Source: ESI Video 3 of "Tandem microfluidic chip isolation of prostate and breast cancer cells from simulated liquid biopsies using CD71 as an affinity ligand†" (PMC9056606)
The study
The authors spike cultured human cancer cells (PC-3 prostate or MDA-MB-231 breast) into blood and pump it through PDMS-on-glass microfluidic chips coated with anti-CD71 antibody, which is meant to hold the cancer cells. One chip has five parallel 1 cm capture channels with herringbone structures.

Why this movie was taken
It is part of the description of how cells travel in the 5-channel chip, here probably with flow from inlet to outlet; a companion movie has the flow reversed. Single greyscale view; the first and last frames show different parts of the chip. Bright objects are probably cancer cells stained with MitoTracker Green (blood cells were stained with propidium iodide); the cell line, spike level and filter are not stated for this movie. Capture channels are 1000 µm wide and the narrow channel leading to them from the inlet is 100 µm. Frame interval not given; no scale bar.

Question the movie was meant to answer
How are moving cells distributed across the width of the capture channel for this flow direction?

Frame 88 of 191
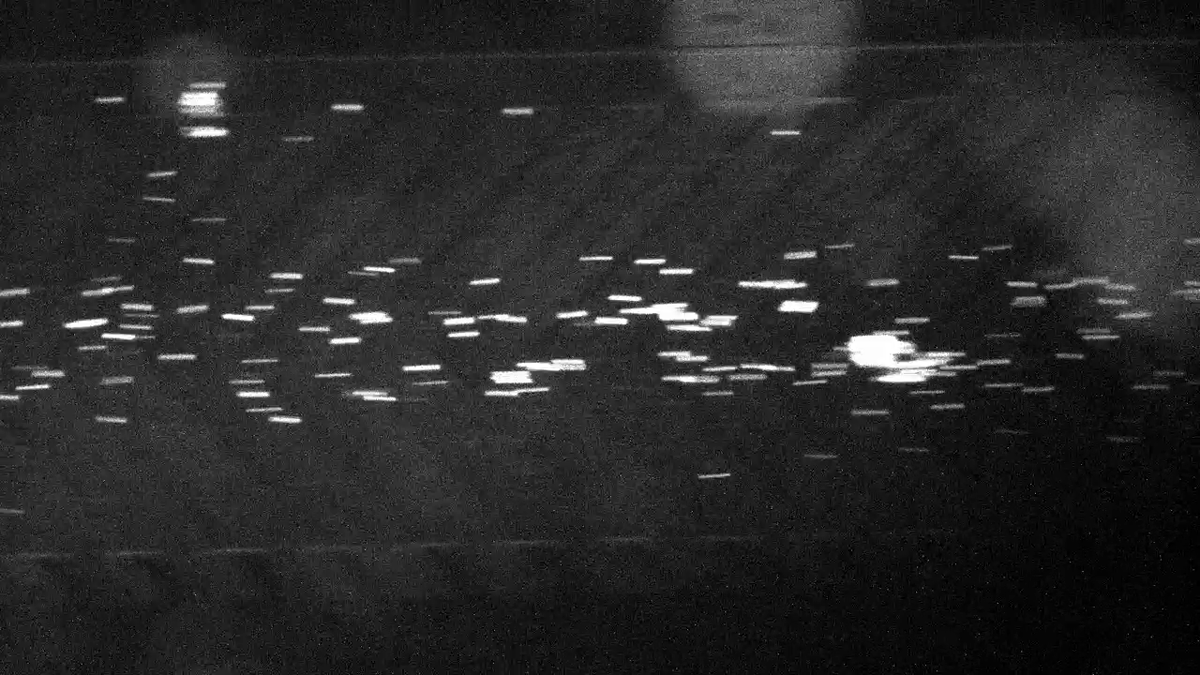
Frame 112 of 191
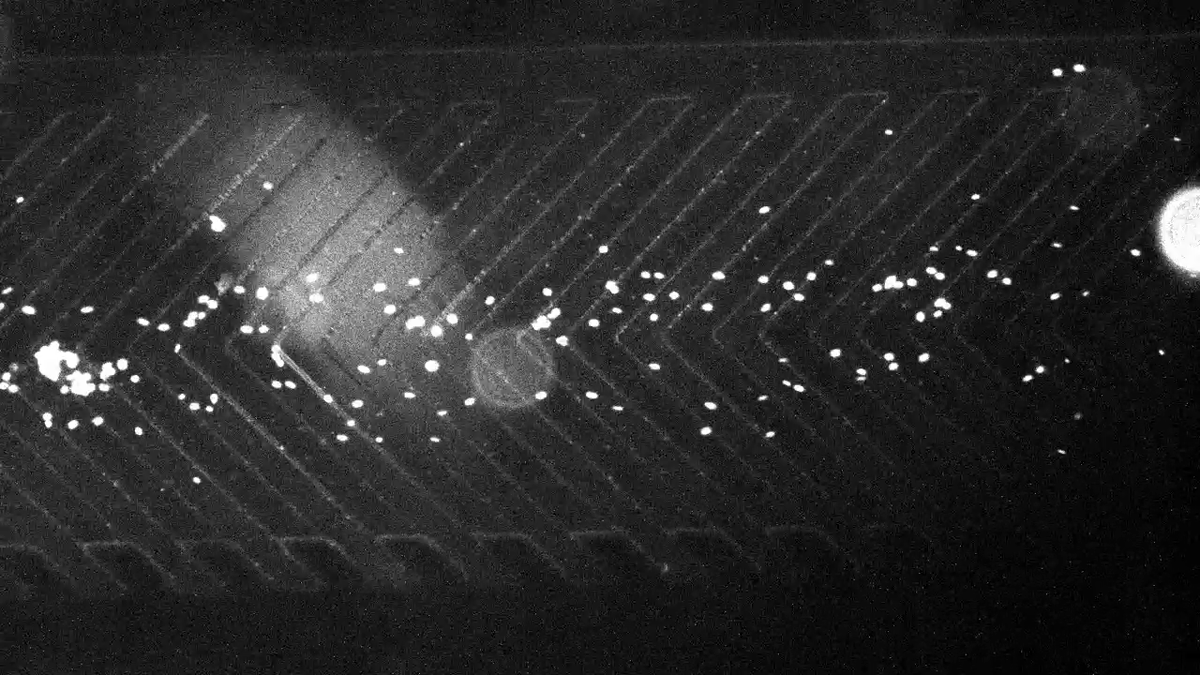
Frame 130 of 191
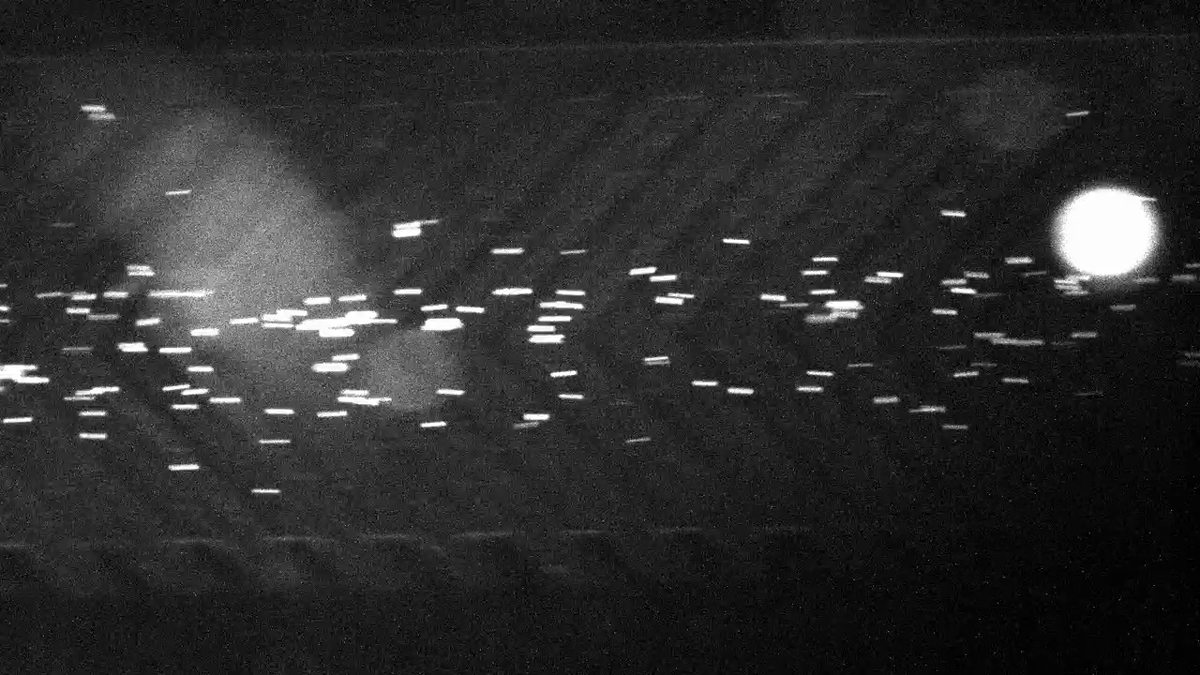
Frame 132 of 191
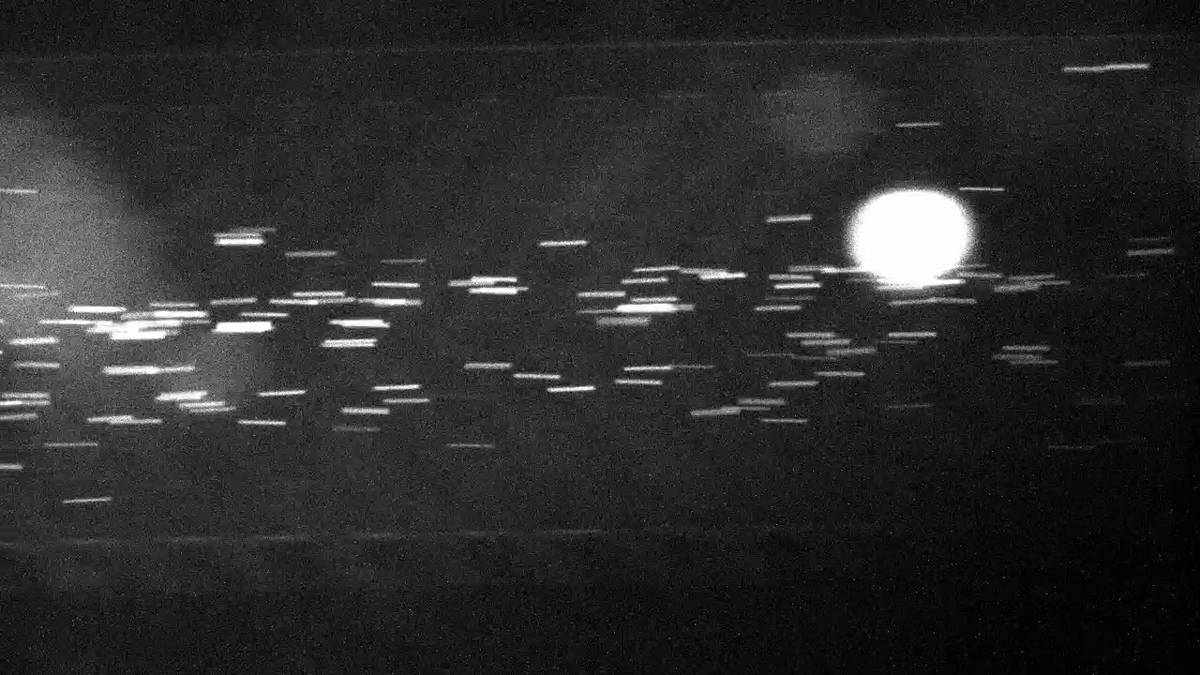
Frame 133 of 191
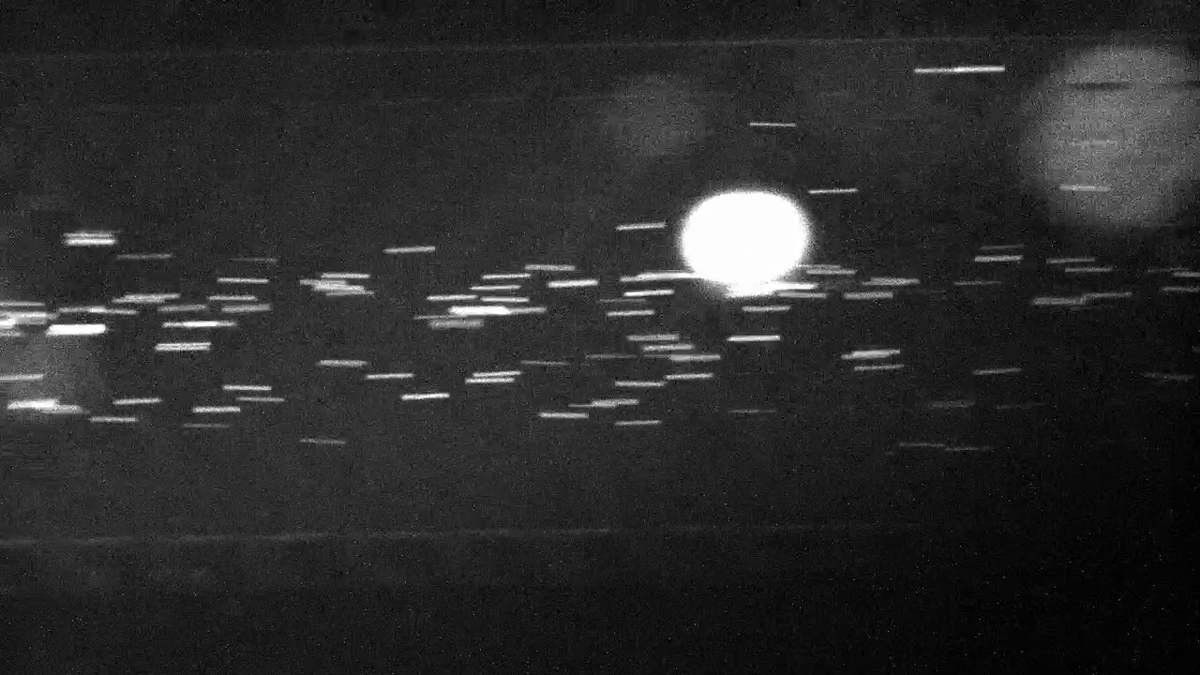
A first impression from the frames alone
Moving cells run in two bands beside the apex line, leaving the midline thin and the flanks sparse. Seen: cells that fanned out widely at the entrance travel farther along as two bands with a thinner strip between them, clearest in frames 112, 155 and 162. Summary measurement: the central 300 µm or so holds about 40% of moving signal near the entrance and 65–80% farther along, assuming a 1000 µm width. Reported for the companion reversed-flow movie: cells run at the sides and leave the middle nearly empty. Known: slanted grooves drive paired counter-rotating flows. Inference: groove circulation sorts cells by where they can stay in each vortex, so a structure meant to mix also keeps cells off much of the antibody-coated surface.

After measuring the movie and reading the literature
Flowing blood cells split around a chevron line
In one recorded channel with V-shaped grooves, flowing white blood cells gathered in two lanes about 90 micrometres either side of the line joining the V tips, an effect already published for plastic beads over similar grooves.

What cannot be tested comes first. No groove-free channel, inert beads or depth imaging is available, and there is one channel and one run per flow direction. So the lanes are seen, the grooves as their cause are inferred, and the detailed mechanism is untested.

The movie follows white blood cells stained with propidium iodide, according to the supplement, not the cancer cells the brief supposed. They move left to right with the V tips pointing upstream.

I counted cells in one frame from each of ten stage-stationary segments. The strip along the V-tip line is thinner than its flanks in 10 of 10, significantly in 7 of 10. Keeping only cells that cannot have been counted twice gives 15 in the strip against 73 beside it, where a flat distribution would give one third (p = 0.0005). In pooled tracks the lanes peak 80 and 100 µm from the line; my first p value from those tracks was too strong, because one cell can give several tracks.

Some measurements went against the description. The gap is not significant at the entrance, is weak at frames 69-84 (20 against 42 in frame 76, p = 0.49) and does not simply grow downstream. The reported rise in central concentration depends on the centre used: within 150 µm of the V-tip line it is 0.52 rising to 0.65-0.81, about the channel midline only 0.35 rising to 0.45-0.60.

An accident of manufacture gives the best evidence for the grooves. Their layer is about 90 µm off the channel midline, and the gap follows the V tips: the same test at the midline finds it in 0 of 10 frames. In the reversed-flow movie the same detector finds cells mostly near the walls, less cleanly in its last two segments. A stuck clump may sharpen the split, but the gap exists before it.

Settled cells swept in by floor flow and kept off the line by rising fluid would fit. My attempt to see such circulation failed in longer tracks, and finite-size contact with the grooves remains possible.

The paper reports central focusing here and wall focusing in reverse, and credits the herringbone. None of its six figures plots it. PMC8392838 already reports two peaks for herringbone grooves and explains them by central upward flow. What remains new is modest: white cells, this chip, and lanes registered to misplaced grooves. Nothing here shows that capture suffers; the few resting cells glimpsed in s002 lie mostly near the V-tip line.

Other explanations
1. Inlet or smooth-channel streaming: entry cells are broad (IQR 303 µm, later 176-240) and the gap follows the offset V-tip line. No smooth channel to test. About 6%.
2. Detection or illumination artefact: the same detector finds many flank cells in s004 (110 and 165 tracks, similar intensity); bands are visible unprocessed. The lower right is dim, so exact flank counts may be low. About 2%.
3. Stuck clump or round obstacles split the stream. For: at 94-102 the raw ratio is 0.81 before the clump and 0.50 after, and it is weak at 69-84 upstream of it. Against: the gap is already present at frames 41 and 56, about 2.6 mm in. About 7% as main cause; may well sharpen it locally.
4. Finite-size contact with the grooves instead of settling: zigzag at groove spacing by eye; not excluded. About 25% as mechanism.
5. Inertial focusing: unlikely at 0.03-0.06 mL/h per 1 mm channel (inference).

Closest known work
PMC8392838 (opened; Biosensors 2021) is nearest: low-Reynolds V grooves centre particles, and closed herringbone gives 'strong two-peak distributions' of 15 µm beads, explained by central upward flow (over 80 µm/s simulated vs 6.6 µm/s settling); C2C12 cells were also tested with herringbone. Differs: laser grooves in the glass floor, mainly beads, and no flow reversal in the passages read. Left as new: white cells, a 1 mm capture-chip channel, lanes following grooves offset from the channel, and the reversed-flow counterpart.
PMC7813873 (opened): sinking particles carried to the centre by inward floor flow.
PMC13378550 (opened): chevrons align particles and cells into two symmetrical streams, at Re 5-250 with lift, near side walls.
PMC5096722 (opened): forward vs reverse herringbone flow; passages read concern mixing of solutes.
PMC9056606 (opened): source paper.
Hsu et al. 2008 (microvortex focusing): seen only as a reference in PMC8392838, not found by search, not read.

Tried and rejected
Steady growth of the gap downstream: rejected (weak at 69-84). Circulation from lateral drift: not shown. Slower outward than inward motion (about 9 vs 12-13 px/frame in tracks of 7 or more) could hint at depth, but linking bias is not excluded. Track-based p = 8e-8: overstated, replaced by single-frame and non-recurring-cell tests; in the latter frame 171 left no cells and frame 145 only 34 of 101. Clump as sole splitter: rejected. Link to capture: not measured; in s002 the few bright cells seen at rest in sampled frames lie mostly on or near the apex line, not obviously in two lanes, which speaks against carrying the lanes over to captured cancer cells. A check was a failed script.

